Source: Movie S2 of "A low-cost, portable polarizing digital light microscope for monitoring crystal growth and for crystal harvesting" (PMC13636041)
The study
The authors build a cheap, largely 3D-printed holder around a handheld digital microscope, with top and bottom lighting and polarizing filters, and test it for watching protein crystallization.

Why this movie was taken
To try remote viewing of a plate in the cold. No cells are filmed. A 0.8 µL drop of chicken egg white lysozyme was brought into contact with a 0.5 µL drop of precipitant (sodium chloride, acetate, PEG 5000 MME) in a sealed glass sandwich well, kept about 10 min in a 4 °C cabinet, then at room temperature (19–22 °C) for a stated 6 h. No stain or fluorescent marker; lighting and polarizer settings are not stated. Single panel. Stills taken by Wi-Fi on a phone were joined as slides, about 2 s each with 0.7 s fades. Printed clock: 4 min in the first usable frame, 214 min in the last. Scale bar 500 µm, ticks every 50 µm.

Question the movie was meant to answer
What happens in the drop, where and when, during the cold period and the later incubation at room temperature?

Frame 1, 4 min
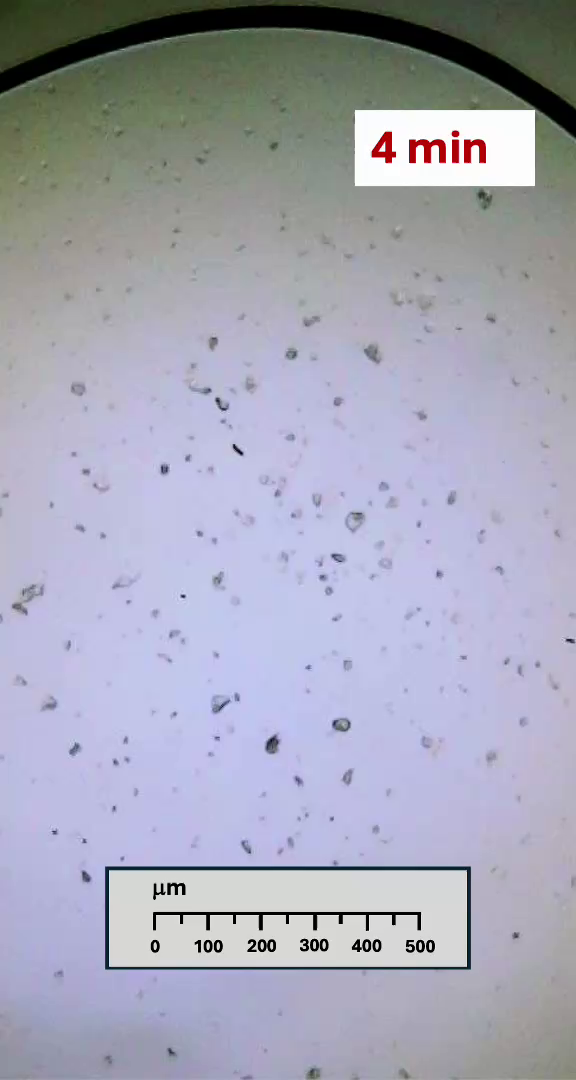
Hen egg white lysozyme, a compact 14 kDa enzyme, is here being driven out of solution. At acetate-buffered acidic pH its molecules carry a strong positive charge and repel one another. Chloride and sodium screen that repulsion, while PEG excludes volume and favours protein contacts. Known work shows that lysozyme in sodium chloride becomes less soluble on cooling, so the few minutes at 4 °C should raise supersaturation and promote nucleation; warming should then slow new nucleation while existing nuclei grow, provided the solution remains supersaturated. Protein and precipitant also have to mix by diffusion after the drops touch, so conditions may differ across the well. The experiment asks where and when ordered crystals appear under this schedule.

At 4 min, still within the stated cold period, the drop is mostly clear, with no dense precipitate and no recognizable faceted crystal. Scattered irregular bodies, the largest about 40 µm across, lie throughout the liquid inside the curved dark boundary, probably the well or drop edge. Their ragged outlines do not identify them: they could be undissolved protein, amorphous aggregates formed on mixing, dust, or very early crystals. Faceted growth would point to crystals; unchanging size and shape would favour inert material.

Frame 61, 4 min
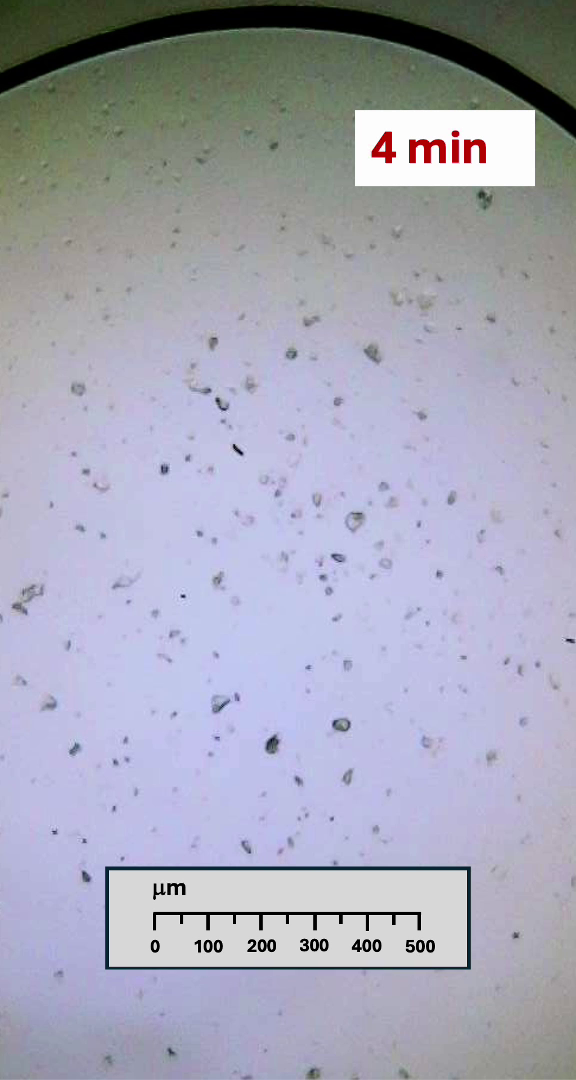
The lysozyme drop shows no change here, because the clock stays at 4 min and the movie is holding the same still. Every body keeps its place and outline, but since no experimental time passes, this says nothing about whether the protein is nucleating, growing or stalled. In particular, it can't count as the unchanging size and shape that would mark the ragged bodies as inert. Nuclei could already exist unseen: critical nuclei of lysozyme are far too small for this microscope to resolve, so a clear drop can't rule out that the cold has started nucleation. The next still with a later clock time will be the first real test.

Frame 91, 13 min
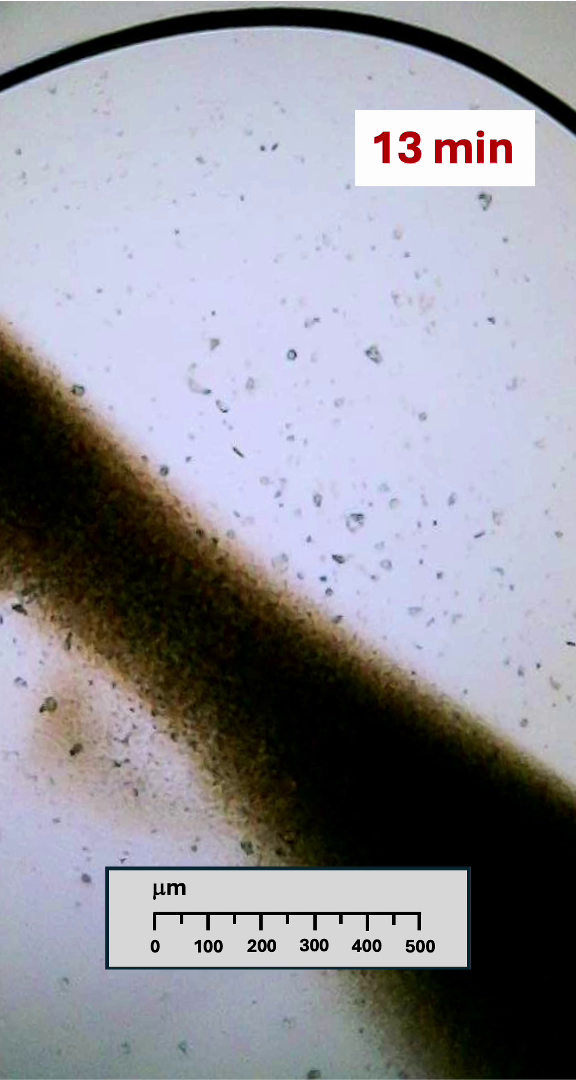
Lysozyme has come out of solution in two ways by 13 min. The obvious one is a dense, opaque band about 400 µm wide, and wider at one end, crossing a drop that was clear at 4 min. It probably follows the front where the protein and precipitant drops meet, where steep salt and PEG gradients raise supersaturation. A companion drop kept at room temperature was still clear at 19 min, so cold probably matters too. Lysozyme in salt is known to split into protein-rich and protein-poor liquids on cooling (PMC12155984), but amorphous precipitate or microcrystals would look similar here. Condensation is unlikely, given the confined band.

The second is easy to miss. In the clear liquid between the band and the curved boundary, at least six compact specks about 10 µm across now stand at places that were empty at 4 min, while the ragged bodies among them keep their places and outlines and are probably inert. The new specks are too small to show faces and could be young crystals or droplets; steady growth in place would favour crystals.

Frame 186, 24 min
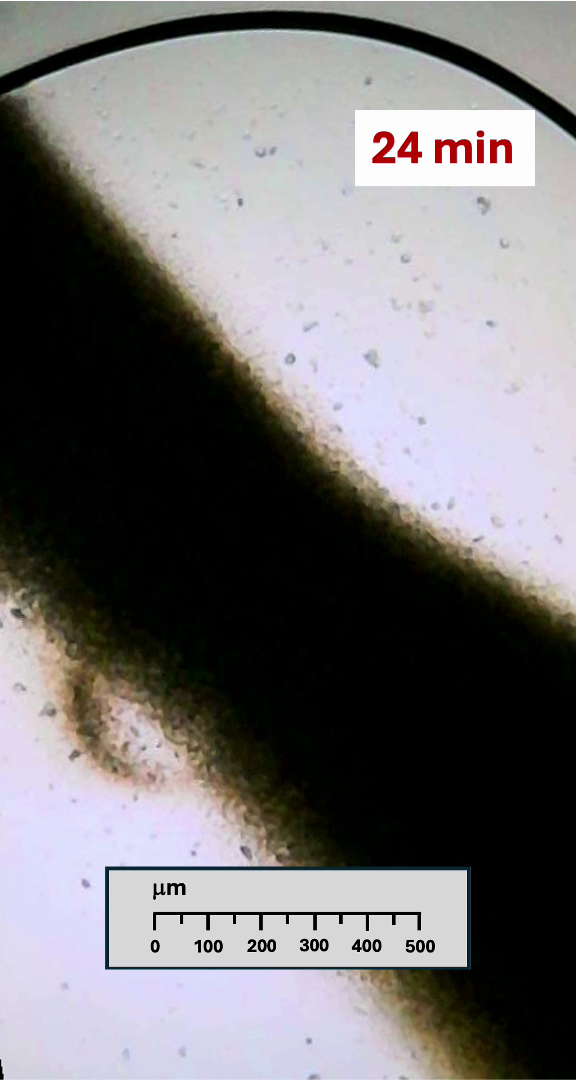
The opaque lysozyme-rich zone is spreading mainly to one side. Its sharp margin advances roughly 300 µm toward the curved boundary, faster after 19 min than before, while the opposite margin barely moves. Fixed bodies ahead of it keep their places and others are swallowed, so the zone itself has moved. Diffusion could carry lysozyme or PEG that far in 11 min but should slow down, so the speed-up suggests flow, a burst of nucleation or further cooling.

In the clear liquid ahead, the specks that appeared by 13 min enlarge from about 10 to 15-20 µm and gain rounded outlines with bright centres, while ragged neighbours do not grow. That is real growth rather than refocusing, so these bodies are probably young crystals, although droplets could also be round.

By schedule the plate is now at room temperature, where a cold-driven dense phase should clear. It spreads and darkens instead, so the plate may still be cold, or mixing outweighs warming. On the slower side, the faint haze thinned by 19 min, then a grainy ring appeared around a clearer centre, probably local dissolution and reprecipitation.

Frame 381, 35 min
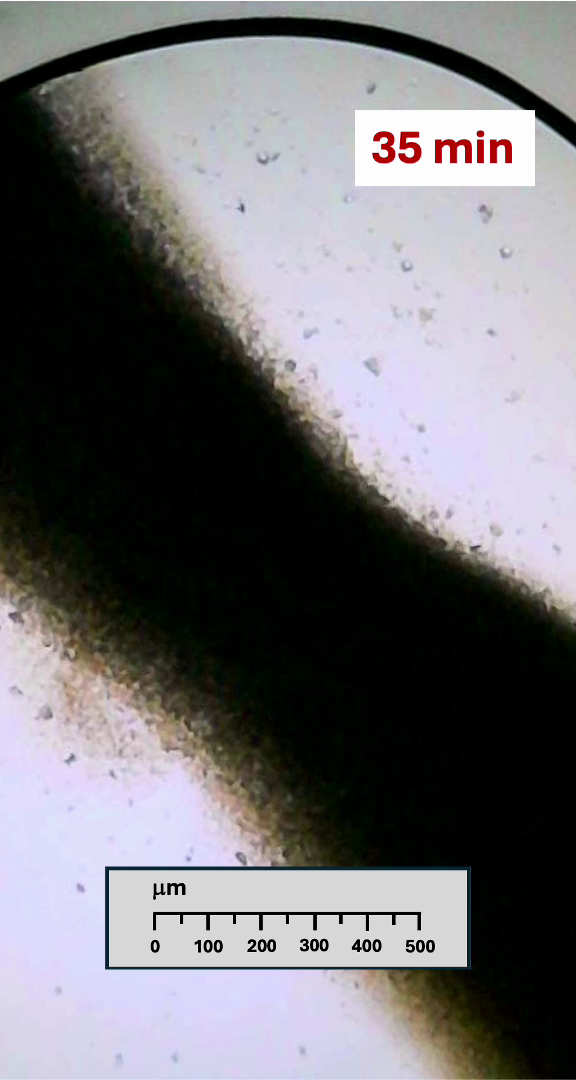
The lysozyme-rich zone has largely stopped its rapid advance, and its margin is now coarsening. Over 11 minutes the opaque core barely moves, but beside the curved boundary its smooth edge becomes a fringe of distinct grains, roughly 10-20 µm, with light passing between them. After 30 min this fringe widens by several tens of micrometres, with a smooth haze ahead of it. This suggests protein passing from many fine particles into fewer, larger ones, by droplets merging or ripening. A slight focus change could exaggerate the grain. The haze may be fresh precipitate or out-of-focus grains.

On the slower side, the ring's dark arm thins and the ring gives way to a paler grainy patch, so protein there is probably redissolving or redistributing.

In the clear liquid ahead, the young clear-centred bodies persist but gain only a couple of micrometres, reaching about 20 µm. They are taking up protein slowly, perhaps because cold slows attachment or the dense zone holds much of the protein. Ragged bodies around them stay unchanged, consistent with inert material.

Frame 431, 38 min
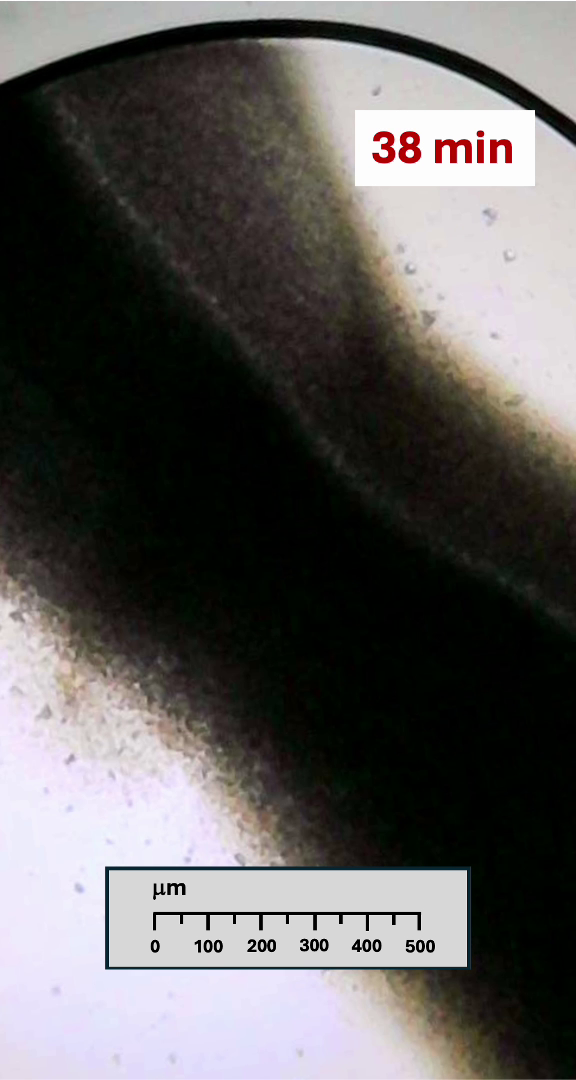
Lysozyme has come out of solution again: a second turbid band, about 300 µm wide, now lies between the old grainy margin and a new edge nearer the curved boundary. It appeared within three minutes, in liquid that looked almost clear, while bodies ahead of it stayed put. That is fast for lysozyme diffusing in, so it probably reflects a burst of nucleation in already supersaturated liquid, or flow carrying in precipitant or particles; these stills cannot separate the two. My earlier reading that the advance was ending was wrong: it comes in steps.

The old margin persists as a thin, paler seam between the black core and the less opaque new band. Grains there may have drawn down nearby protein, leaving little to precipitate, as in the banding known from other precipitating systems. A gap in particle packing is an alternative. The opposite margin barely changes, and no facets are resolved.

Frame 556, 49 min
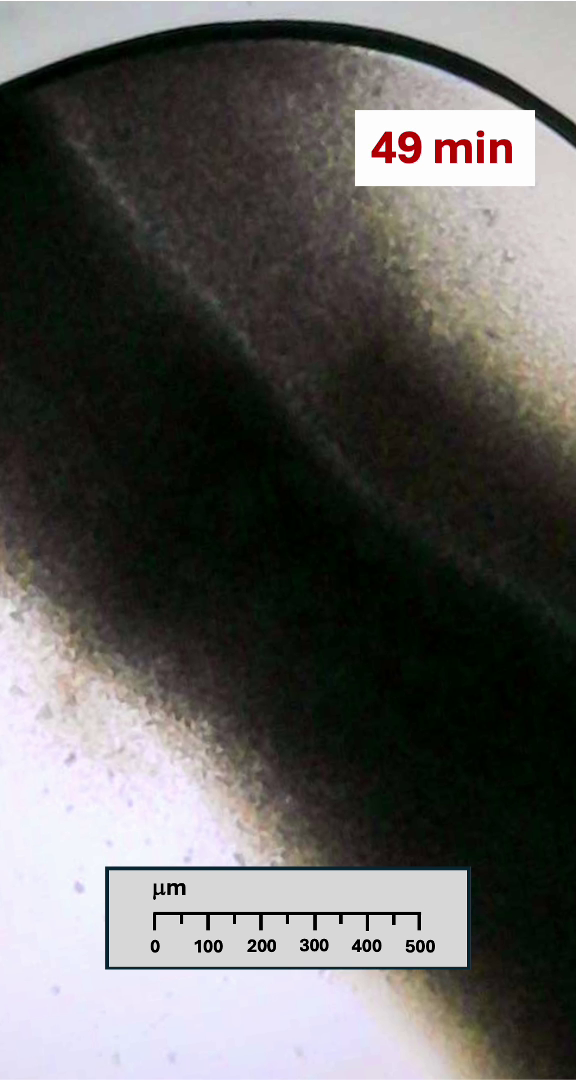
Lysozyme's precipitation front takes another step toward the curved boundary, then partly clears. By 45 min a grainy haze has spread over roughly 200 µm of formerly clear liquid and hidden the bodies there; by 49 min much of it has thinned, leaving scattered grains. A ragged body and a clear-centred round one reappear together where they were. The ragged body has not changed since 4 min and is probably stuck to the glass; the round one, absent at 4 min and about 20 µm across by 35 min, is probably a young crystal that survives while the haze around it comes and goes.

As after the earlier advance, a smooth edge has given way to coarse grains, so fine protein is probably redissolving into larger particles. Settling or flow could also thin the haze. If the plate warmed on schedule, a fresh temperature jump is an unlikely trigger.

The black core now passes slightly more light, perhaps from the same coarsening, though exposure may contribute. The seam persists and the opposite margin barely moves. No facets are resolved, so crystals remain probable rather than proven.

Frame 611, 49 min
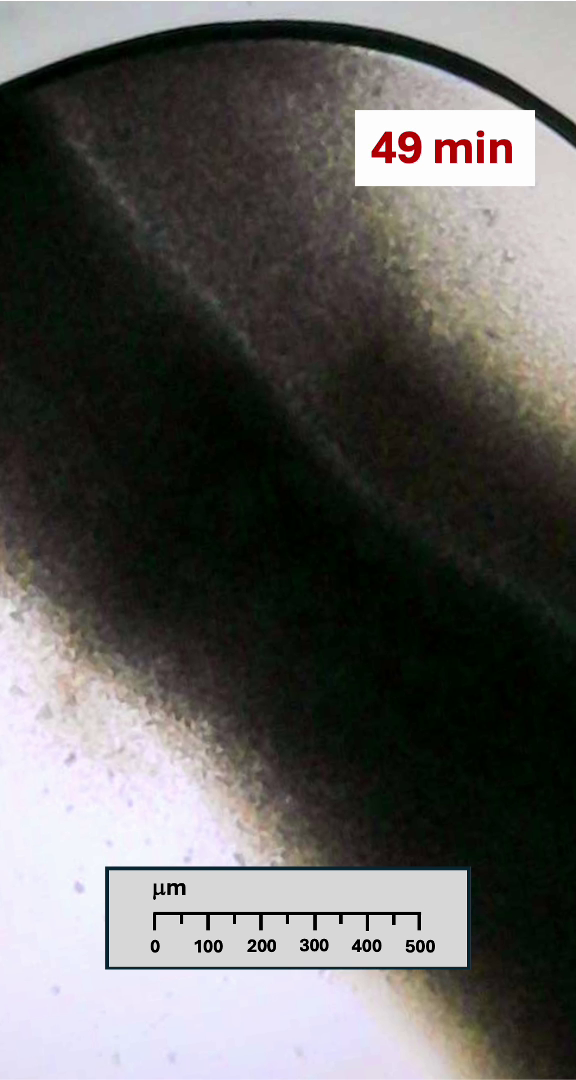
The lysozyme drop shows no change here, because the clock stays at 49 min and the same still is being held. The black core, the paler seam, the outer band and its grainy fringe all match the previous frame, but with no experimental time passing, this doesn't mean that precipitation or coarsening has stopped.

The open question remains whether the fringe grains are crystals fed by the finer protein. If they are, later stills should show fewer, larger grains with straight edges, while the opaque core clears as its less stable protein redissolves. If the haze thinned only through settling or flow, grains should shift or collect without growing.

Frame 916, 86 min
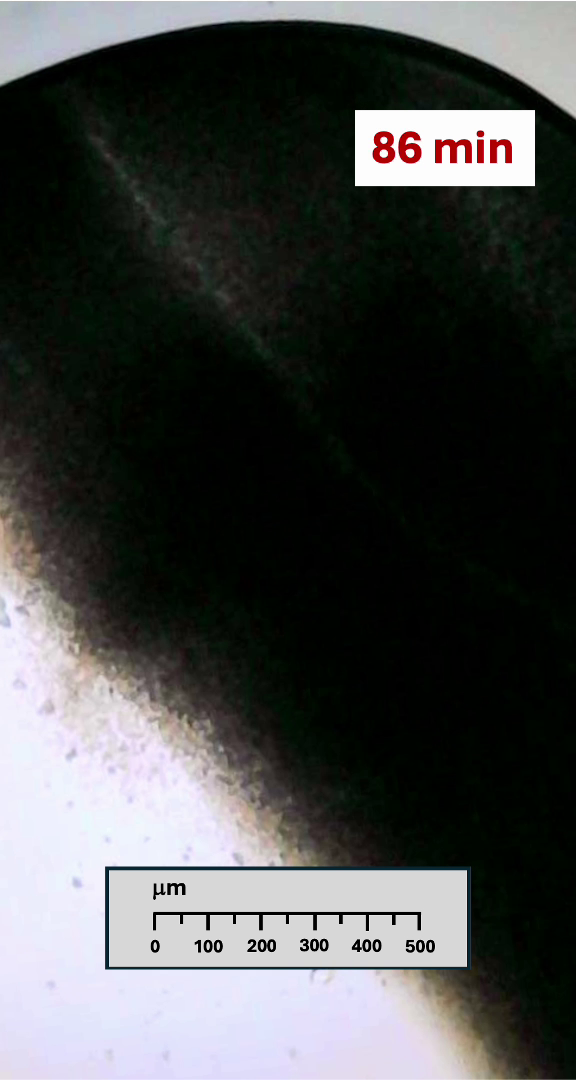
Lysozyme's precipitation front makes its last step on this side, reaching the curved boundary and using up the clear liquid there. Nearly all of it happens by 55 min: roughly 200-300 µm of open liquid turns opaque within six minutes, and afterwards the darkness mainly flickers. The opacity stops at the boundary and the field outside stays bright, so fogging of the outer glass is an unlikely cause.

The coarse fringe of 49 min persists as a second, faint, paler seam beside newer dense material. Two halted margins have now each left a seam, which favours grains locally drawing down protein over a chance packing gap. The core is blacker again, so its earlier lightening was probably temporary or exposure.

On the other side, a clear body in open liquid just outside the slower margin widens from about 30 µm at 55 min to about 40 µm by 86 min and shows straight dark edges, though part is hidden by the printed scale. It is probably a lysozyme crystal, growing slowly at about 0.3 µm per minute while the dense zone stays opaque. Opaque material also retreats by several tens of micrometres at one end of this margin, leaving a grainy patch.

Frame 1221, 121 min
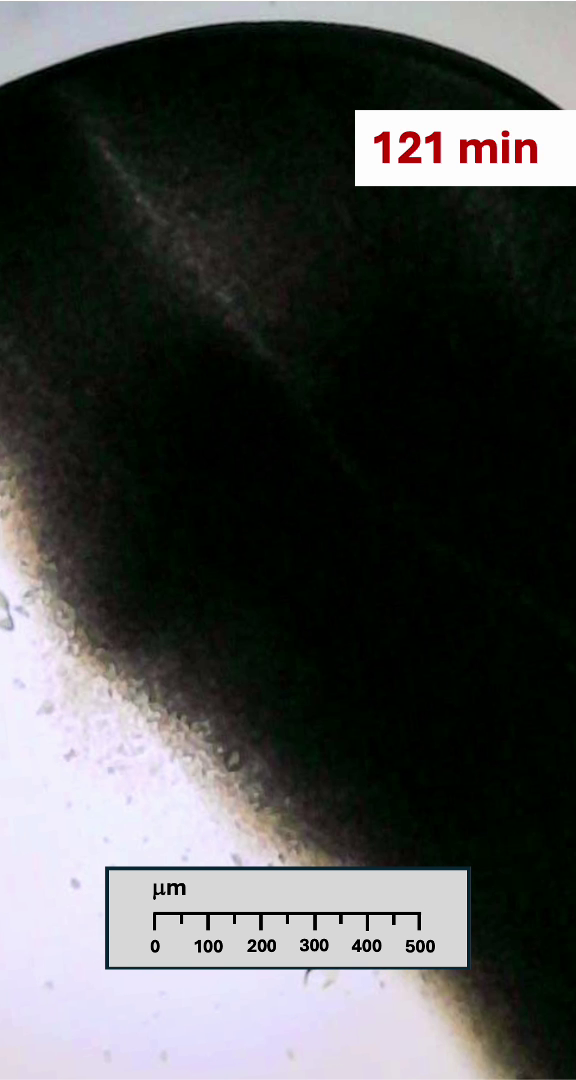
Lysozyme is now being rearranged rather than newly precipitated: the opaque zone has filled its side of the drop, and the slow activity is at the opposite, grainy margin. Over 35 minutes the pale patch there loses much of its fine texture and narrows, while fewer, larger and more sharply outlined grains remain. Finer, more soluble protein probably redissolves and feeds larger particles, though settling or a slight focus change could contribute.

In the clear liquid beside this margin, crystals are probably growing. The straight-edged body followed since 55 min widens from about 40 µm to nearly 60 µm, with the scale hiding part of it, and at the edge of view a pointed, clear-centred body becomes steadily larger. Ragged specks further out barely change, so a focus shift does not explain this. By 121 min a round body with a clear interior also stands clear of the opaque margin.

These bodies enlarge outside the opaque zone, so they take protein from liquid that looks clear yet must still be supersaturated for crystals. The dense zone may be resupplying it as they grow. The core stays black and the first seam stays in place, so any crystals inside remain hidden.

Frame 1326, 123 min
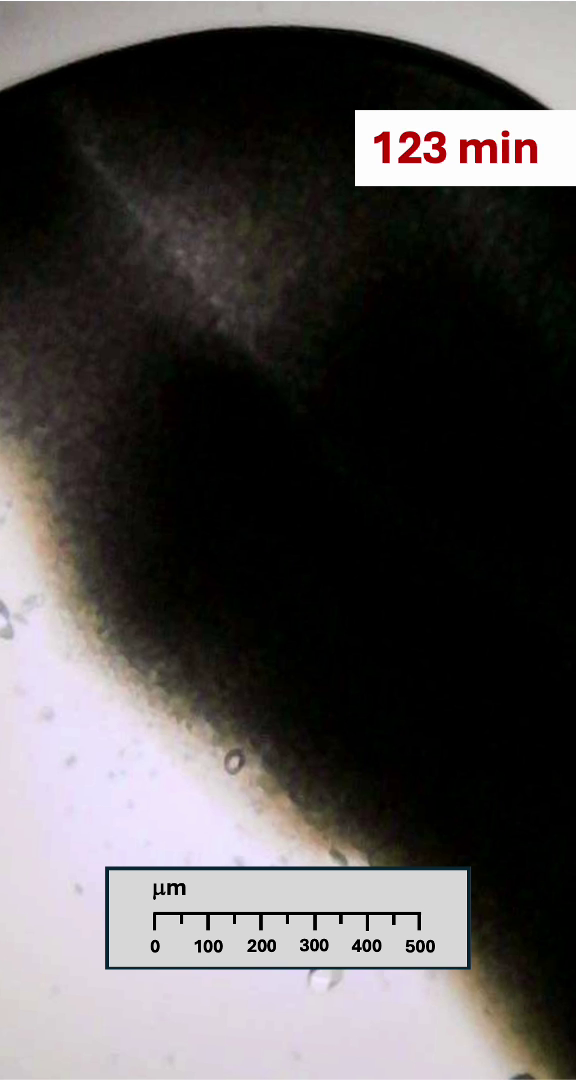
The lysozyme drop shows no transformation I can trust in these two minutes. Much of the grainy fringe at the slower margin vanishes, leaving a smooth pale border, while the seam blurs, specks outside the margin soften and the background brightness shifts. These simultaneous changes point mainly to refocusing or altered lighting, perhaps because the plate was handled. The finest protein may also have begun to redissolve at this margin, but the still cannot separate the two.

One rounded body, about 40 µm across, keeps its place at that margin and now stands out with a dark rim and clear interior. It was already there at 121 min, so it did not form now; it probably lies at a different depth from the fringe grains. It could be a protein-rich droplet, a bubble or a crystal seen without facets. The clear body farther out still shows straight dark edges. Its enlargement since 55 min was gradual and came before this shift in focus, so refocusing cannot account for it. The core remains opaque, and anything growing inside it is still hidden.

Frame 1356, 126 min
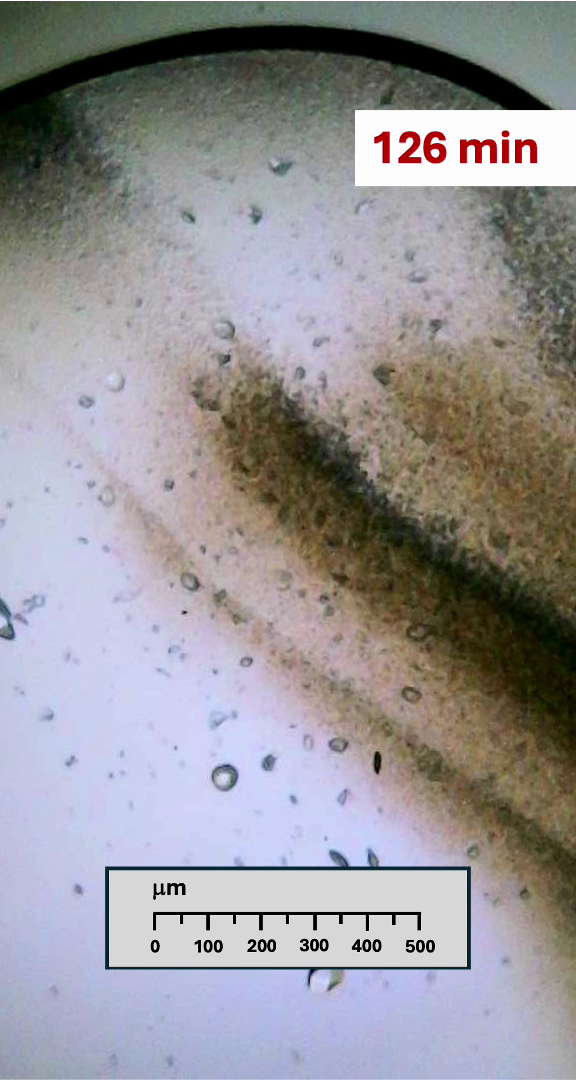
Much of the lysozyme that made the drop opaque has apparently redissolved within three minutes. The liquid beside the curved boundary is now largely translucent. Dense grains persist mainly in a streak through the old core, with a thinner streak along the slower margin. Brighter exposure alone cannot explain the clearing, because the field outside the boundary darkened.

The clearing uncovers crystals in the making: smooth round, oval and sharply pointed spindle-shaped bodies, roughly 25-50 µm long, in places that held nothing of that size or shape at 4 min. They must have grown before or during the turbid period. The ragged specks of 4 min reappear among them unchanged. A round body about 50 µm across lies near where the smaller one sat and is probably the same body, slightly displaced.

Cold-driven, protein-rich droplets dissolve quickly when warmed above their phase boundary, whereas ripening is usually gradual. The plate was therefore probably warmed or handled around now, much later than the stated schedule implies; no temperature is shown. The smooth bodies survive where the opaque material has gone, so they are less soluble than it is.

